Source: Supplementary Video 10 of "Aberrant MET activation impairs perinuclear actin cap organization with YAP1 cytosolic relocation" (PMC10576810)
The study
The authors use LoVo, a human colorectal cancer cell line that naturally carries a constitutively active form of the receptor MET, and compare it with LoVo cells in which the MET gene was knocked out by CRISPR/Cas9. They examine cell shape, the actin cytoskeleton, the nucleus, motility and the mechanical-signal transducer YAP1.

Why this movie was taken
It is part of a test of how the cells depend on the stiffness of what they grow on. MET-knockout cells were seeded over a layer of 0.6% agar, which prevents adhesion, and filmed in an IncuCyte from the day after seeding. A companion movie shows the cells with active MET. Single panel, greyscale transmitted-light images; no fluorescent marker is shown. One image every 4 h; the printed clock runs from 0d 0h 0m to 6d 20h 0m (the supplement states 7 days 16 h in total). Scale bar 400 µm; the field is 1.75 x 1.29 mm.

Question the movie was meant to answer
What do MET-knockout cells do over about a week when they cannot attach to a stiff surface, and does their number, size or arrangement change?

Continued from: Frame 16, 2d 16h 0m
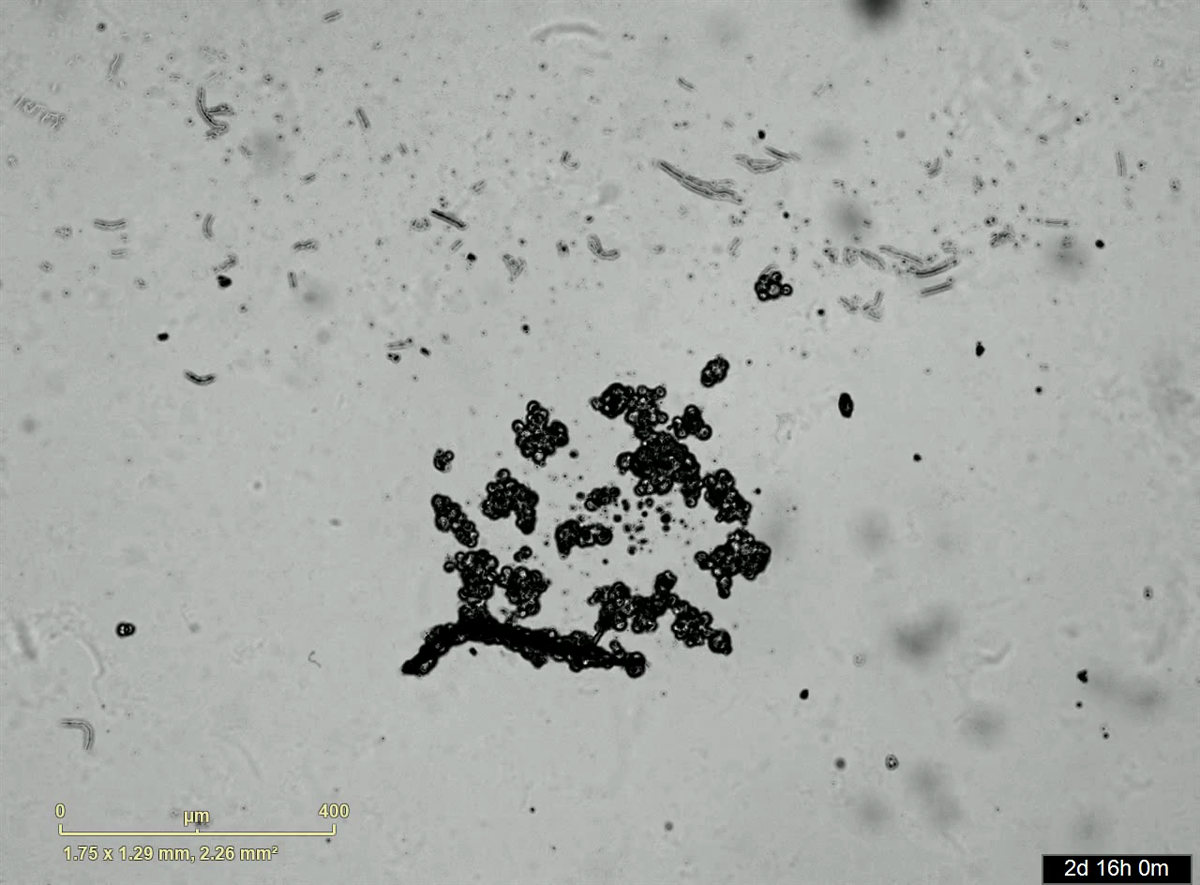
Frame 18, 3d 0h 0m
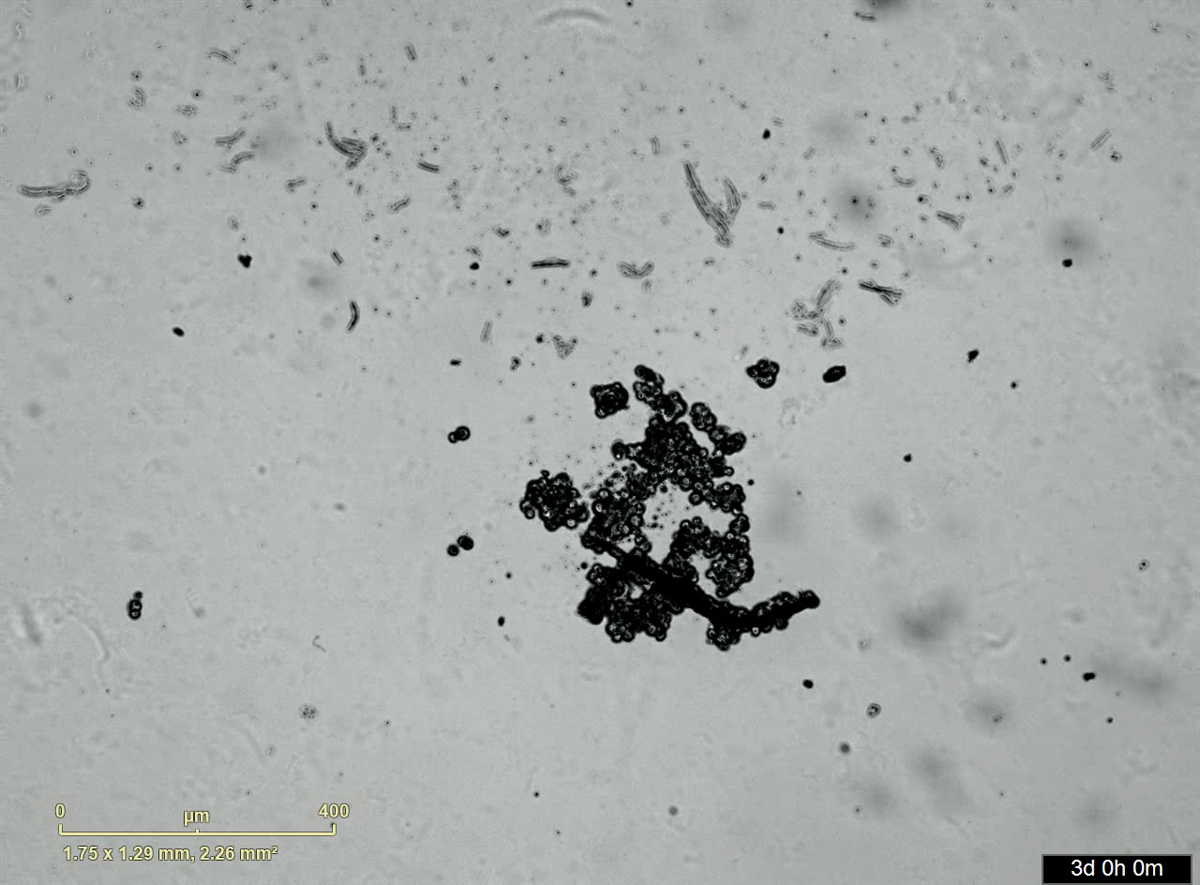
The MET-knockout clumps have gathered again, so the loosening at 2d 16h was temporary. By 2d 20h the left-hand clumps have packed against the fibre, and a separate right-hand clump has formed around a small hole, probably by merger of neighbours. By 3d 0h most clumps form a branched network around a smaller central gap. Their spread has narrowed in one direction only, from about 490 to 340 µm, while staying near 400 µm in the other, so this is a sweeping-together rather than an even contraction. The fibre turns about half a circle over these 8 h, so drift and sweeping probably brought cells together and cell-cell adhesion held them. Division is not needed to explain this, and no clear increase in number is visible.

The straight end of the fibre now looks thinner and less covered, while its bent end stays coated. Cells may have been shed or slid off, which would argue against firm integrin attachment there, although a change of viewing angle is possible. Cells remain round and edges knobbly, so regathering has not become spheroid compaction. Small dark bodies persist in the gap; death remains possible but unproven.

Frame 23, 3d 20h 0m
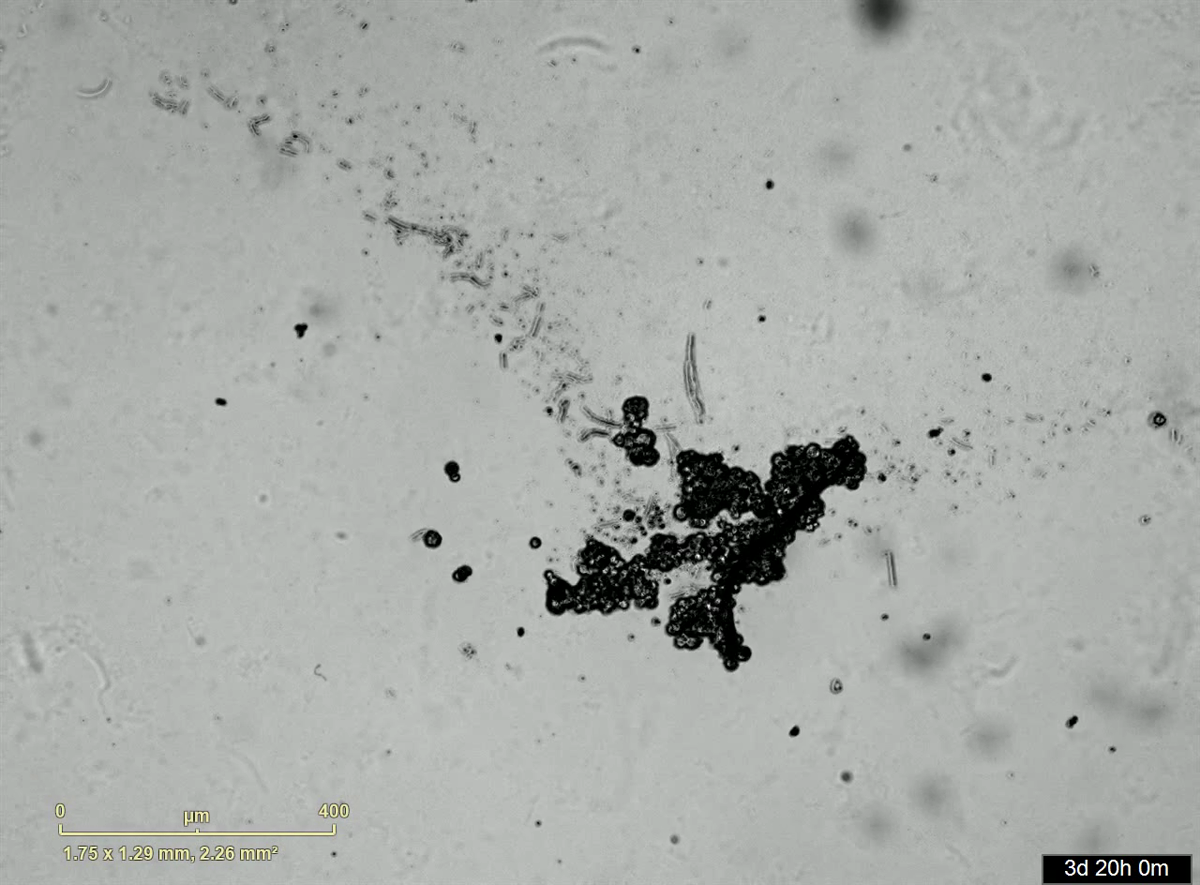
The MET-knockout clumps have separated and regathered again, and the debris now points to passive collection as the cause. Cell-free particles and rods that were scattered above the aggregate have narrowed into streams converging on it, so inward flow or settling probably delivers cells as well. This makes older debris trapped at the meeting point a likelier source of the small dark bodies than the local apoptosis I suggested.

By 3d 8h the upper clumps had merged and hung from the fibre by a stalk of cells, which had broken by 3d 12h. At 3d 16h the fibre lay far away with some clusters still attached, leaving several clumps behind. It was back by 3d 20h, and clumps now abut it again.

The upper clump closed its central hole between 3d 12h and 3d 16h and remains dense, perhaps through modest contraction, although folding would look similar. Round cells still stud every edge, with no clear gain in number.

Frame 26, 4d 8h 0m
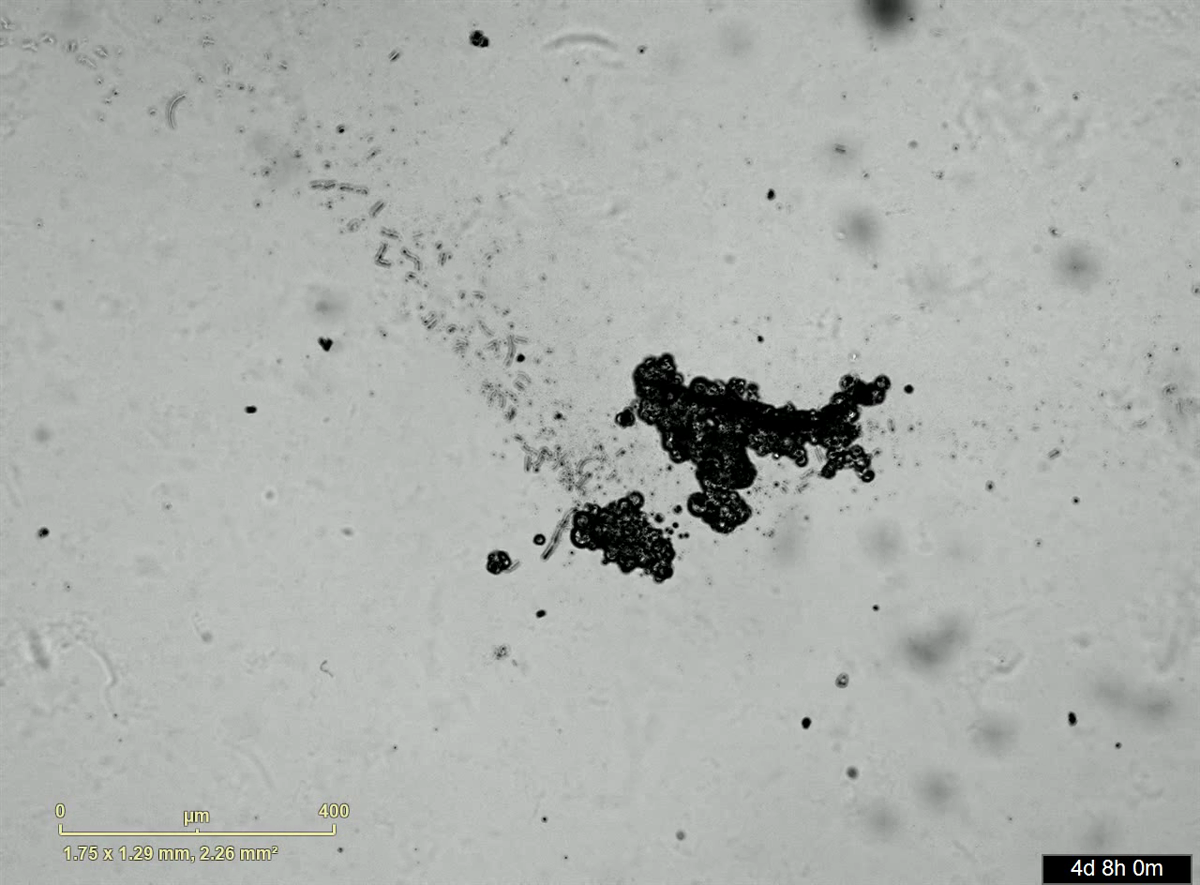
The MET-knockout cells are gathering into fewer, denser bodies, though the links between these bodies still fail. By 4d 0h the fibre has turned and two clumps hang from it with a notch between them, while a thin chain of cells leads to a third. By 4d 4h the notch has filled and the chain has become a thick arm, so neighbours probably swung into contact and adhered. By 4d 8h the arm has parted, leaving a compact free clump about 170 µm long and 100 µm wide, and a knob below the fibre-bound mass.

The filled notch stays closed while the fibre hardly moves, so these contacts may be strengthening. The hanging lobe is also darker and smoother-edged, perhaps from cell stacking with modest cortical contraction. Round cells still cover most edges, so the bodies are not true spheroids, and the fibre's support may help hold the larger one together.

Fusion and overlap explain the changes without division, and no clear gain in number is visible. Small dark bodies remain between the two masses, their origin still unresolved.

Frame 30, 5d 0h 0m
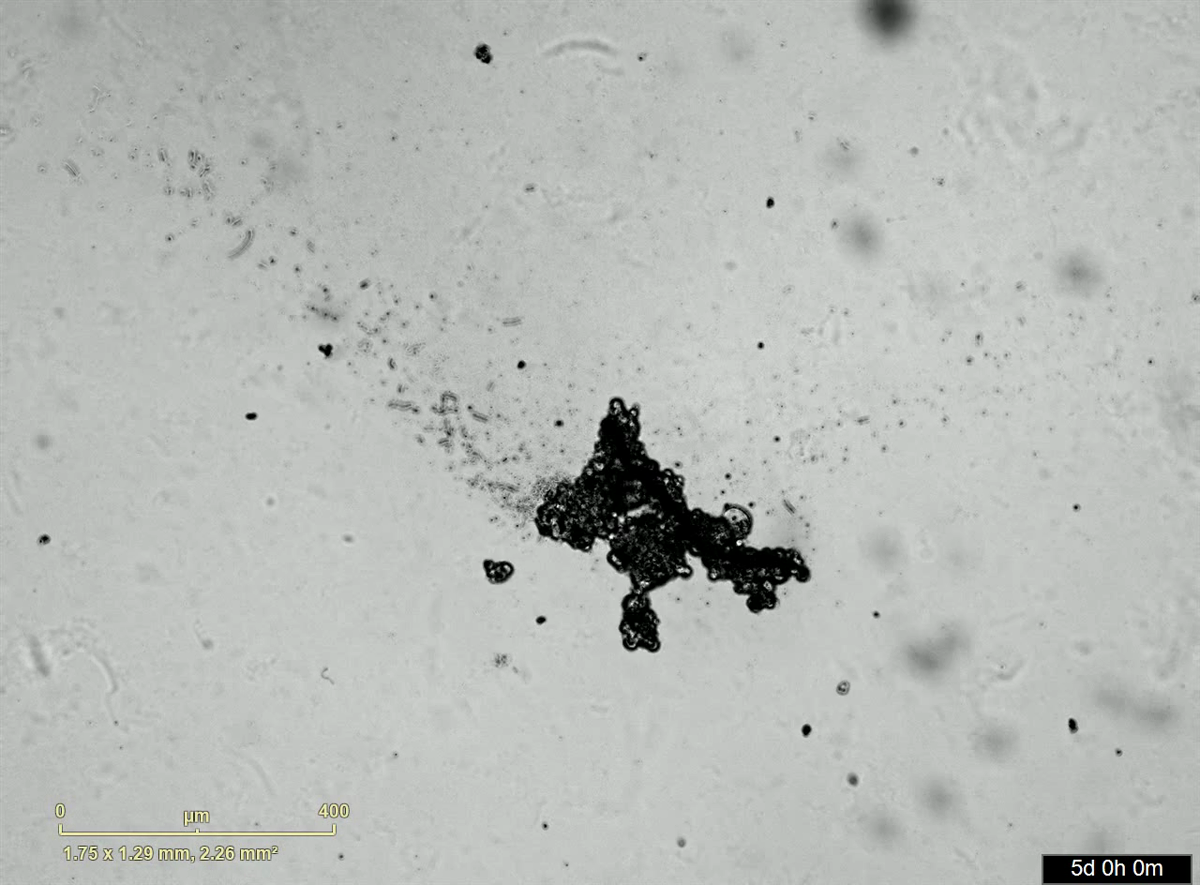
The MET-knockout clumps have drawn into one connected body, again through transport and adhesion. By 4d 12h the knob below the fibre hung from a narrow neck. It was free by 4d 16h, and a chain of cells had reconnected it by 4d 20h. Meanwhile the compact free clump turned without breaking up, which supports strong contacts within clumps and weak bridges between them. By 5d 0h the fibre has rotated with its cells and the free clump has apparently joined them. Small gaps remain, and a short clump hangs below by a thin stalk.

Particles still stream toward this meeting point. The dark bodies between the masses are no longer distinct, probably swept under or trapped, so their link to death stays unproven. A thin-walled round body about 40 µm wide beside the fibre could be a swollen dying cell or debris.

Edges remain knobbly, and opaque overlap prevents counting, so neither proliferation nor true spheroid compaction is evident.

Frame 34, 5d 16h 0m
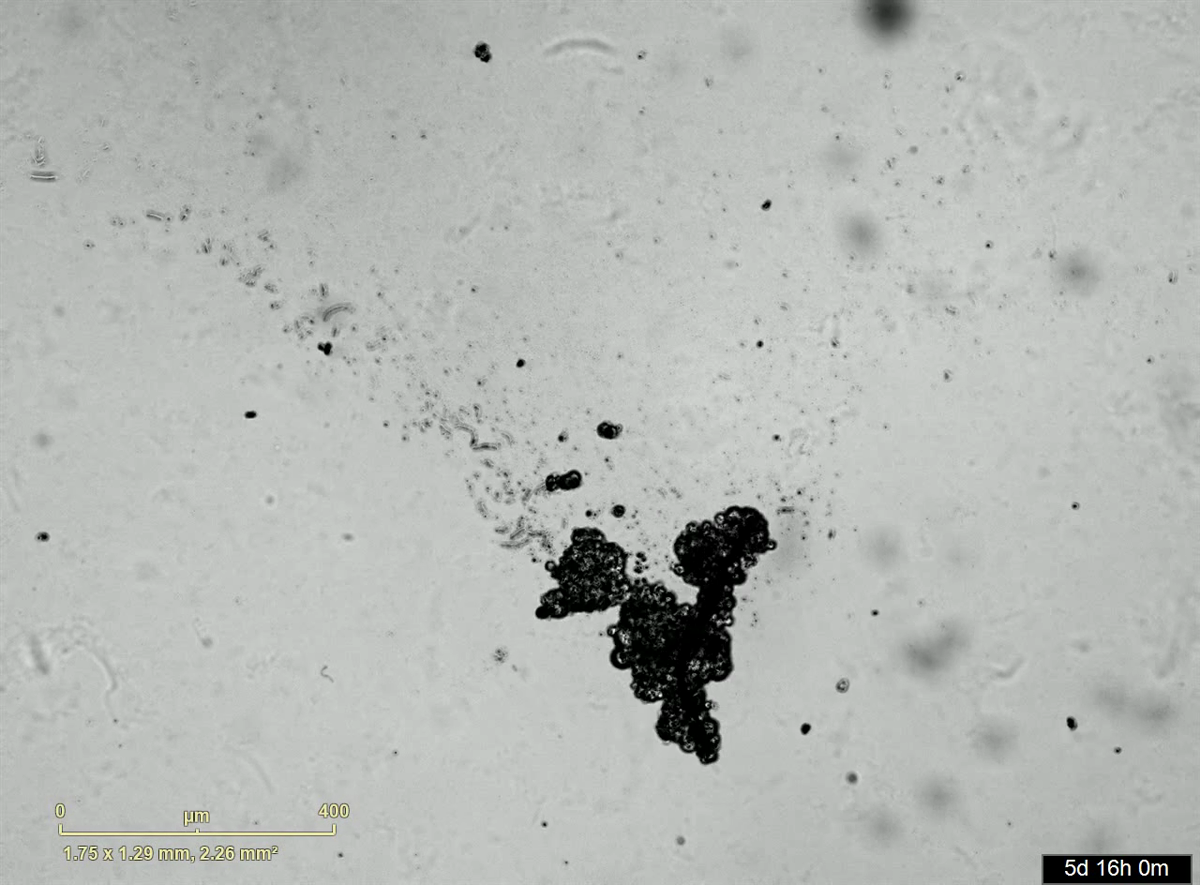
The MET-knockout cells are consolidating into larger, denser clumps, but these still join and separate as units. The hanging clump draws close below the fibre-bound mass by 5d 4h, looks nearly detached at 5d 8h, then merges with it by 5d 12h and stays. The left clump opens a gap by 5d 8h and regains only a narrow bridge by 5d 12h. A small free group of a few cells passes close beside it without joining, and is still separate at 5d 16h, so coming near is not enough for capture.

The fibre rotates and the aggregate shifts by about 100 µm, while debris moves along its stream toward it by over 100 µm. Passive transport therefore probably makes these contacts and adhesion retains them. Cells at the fibre's upper end form a rounder mass by 5d 16h, consistent with modest contraction, though rotation and stacking could contribute.

Small dark bodies are again visible in the gap, consistent with earlier hiding, but their origin remains uncertain. The thin-walled body is no longer distinct. Round cells still stud the edges, and fusion explains the larger clumps without requiring proliferation.

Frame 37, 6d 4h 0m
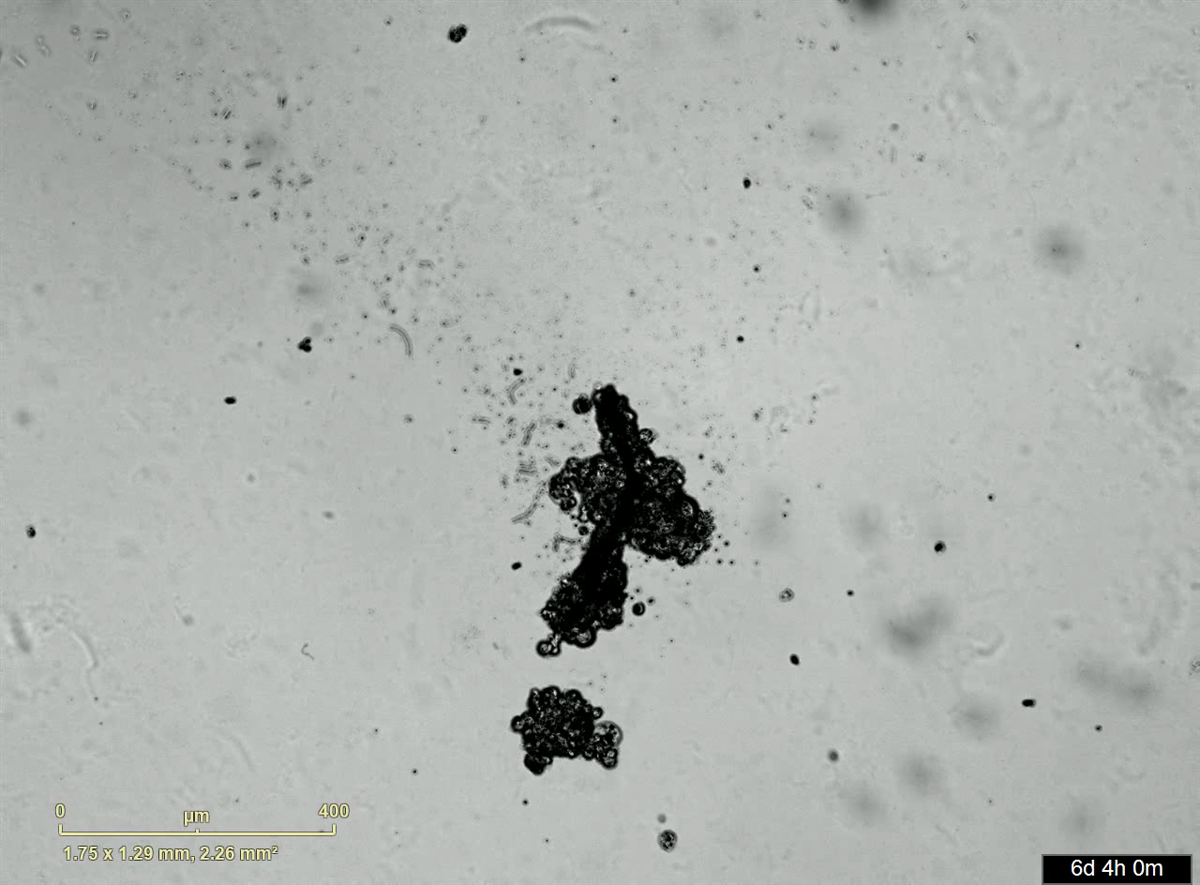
The MET-knockout aggregate has again split at its weakest link. At 5d 20h the left clump, rounder by then, still hangs from the fibre-bound mass by a narrow bridge. By 6d 0h the fibre has swung round and a free clump of similar size, probably the same one, lies below it. By 6d 4h the two remain apart. Rotation or flow probably tore the few contacts while adhesion inside each clump held.

The free clump stays compact at about 130 µm without the fibre's support, so cell-cell contacts can sustain at least this much cohesion. Its outline changes from a concave side to a protruding group of round cells, which may be turning, and it does not smooth into a spheroid.

The debris stream broadens by 6d 4h, suggesting weaker convergence. Dark bodies now appear on other sides of the fibre-bound mass too; they could be displaced debris or newly shed dead cells. No gain in cell number is evident, although overlap still prevents counting.

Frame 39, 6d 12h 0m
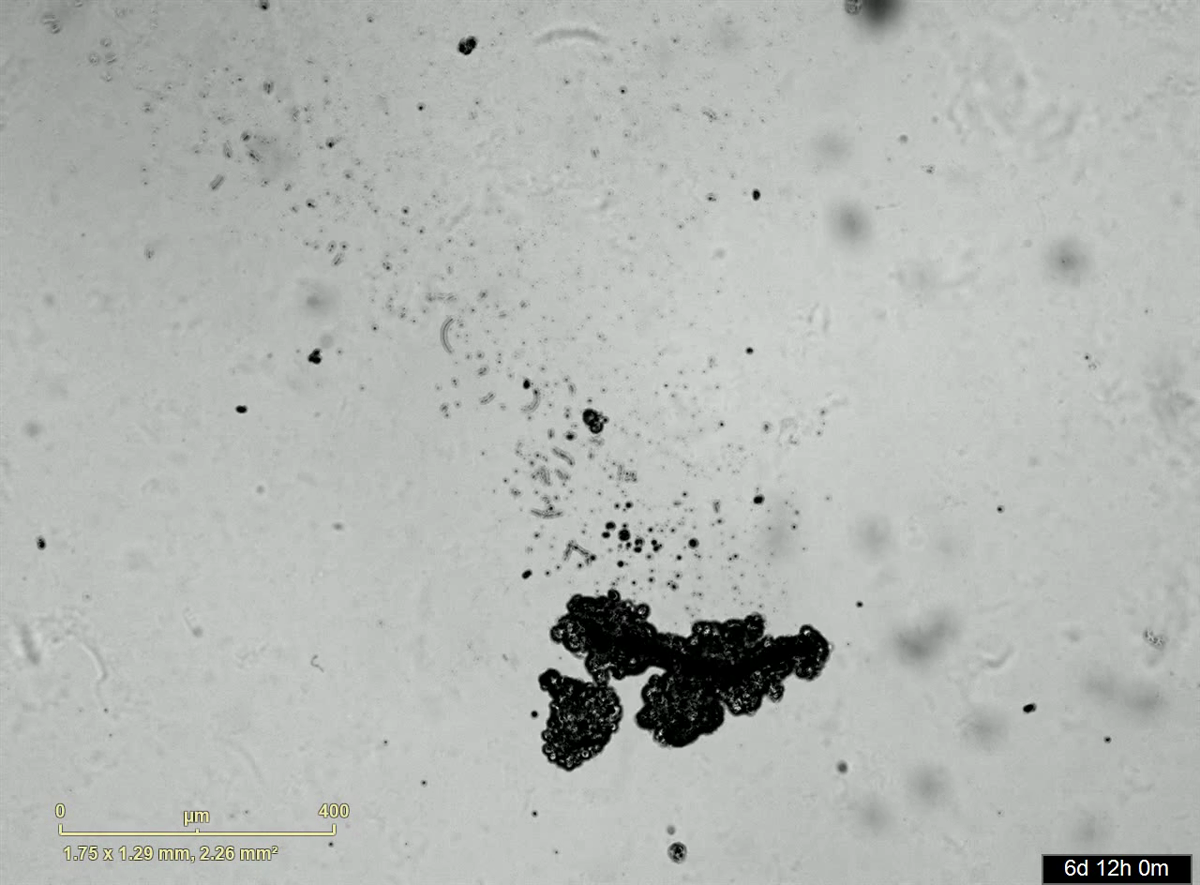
The MET-knockout aggregate stays intact through a large displacement but drops the material it was not adhering to. Between 6d 8h and 6d 12h the fibre-bound mass swings crosswise and moves roughly 200 µm, while the free clump turns but barely travels, bringing the two into or close to contact. The debris stream stays put, so a uniform current cannot explain this move; rolling or sliding on the agar is more likely. This narrows my reliance on shared flow.

Dark round bodies of several sizes now lie exposed where the mass had rested, supporting the idea that they were hidden beneath it. Their failure to travel with it suggests they are not bonded to living cells, consistent with apoptotic remnants or collected debris. A small cell group beside the fibre, separate by 6d 8h, is also left behind.

The free clump presents a smoother side, perhaps from tighter packing or simply rotation. Round cells still stud most edges, and no gain in number is evident.

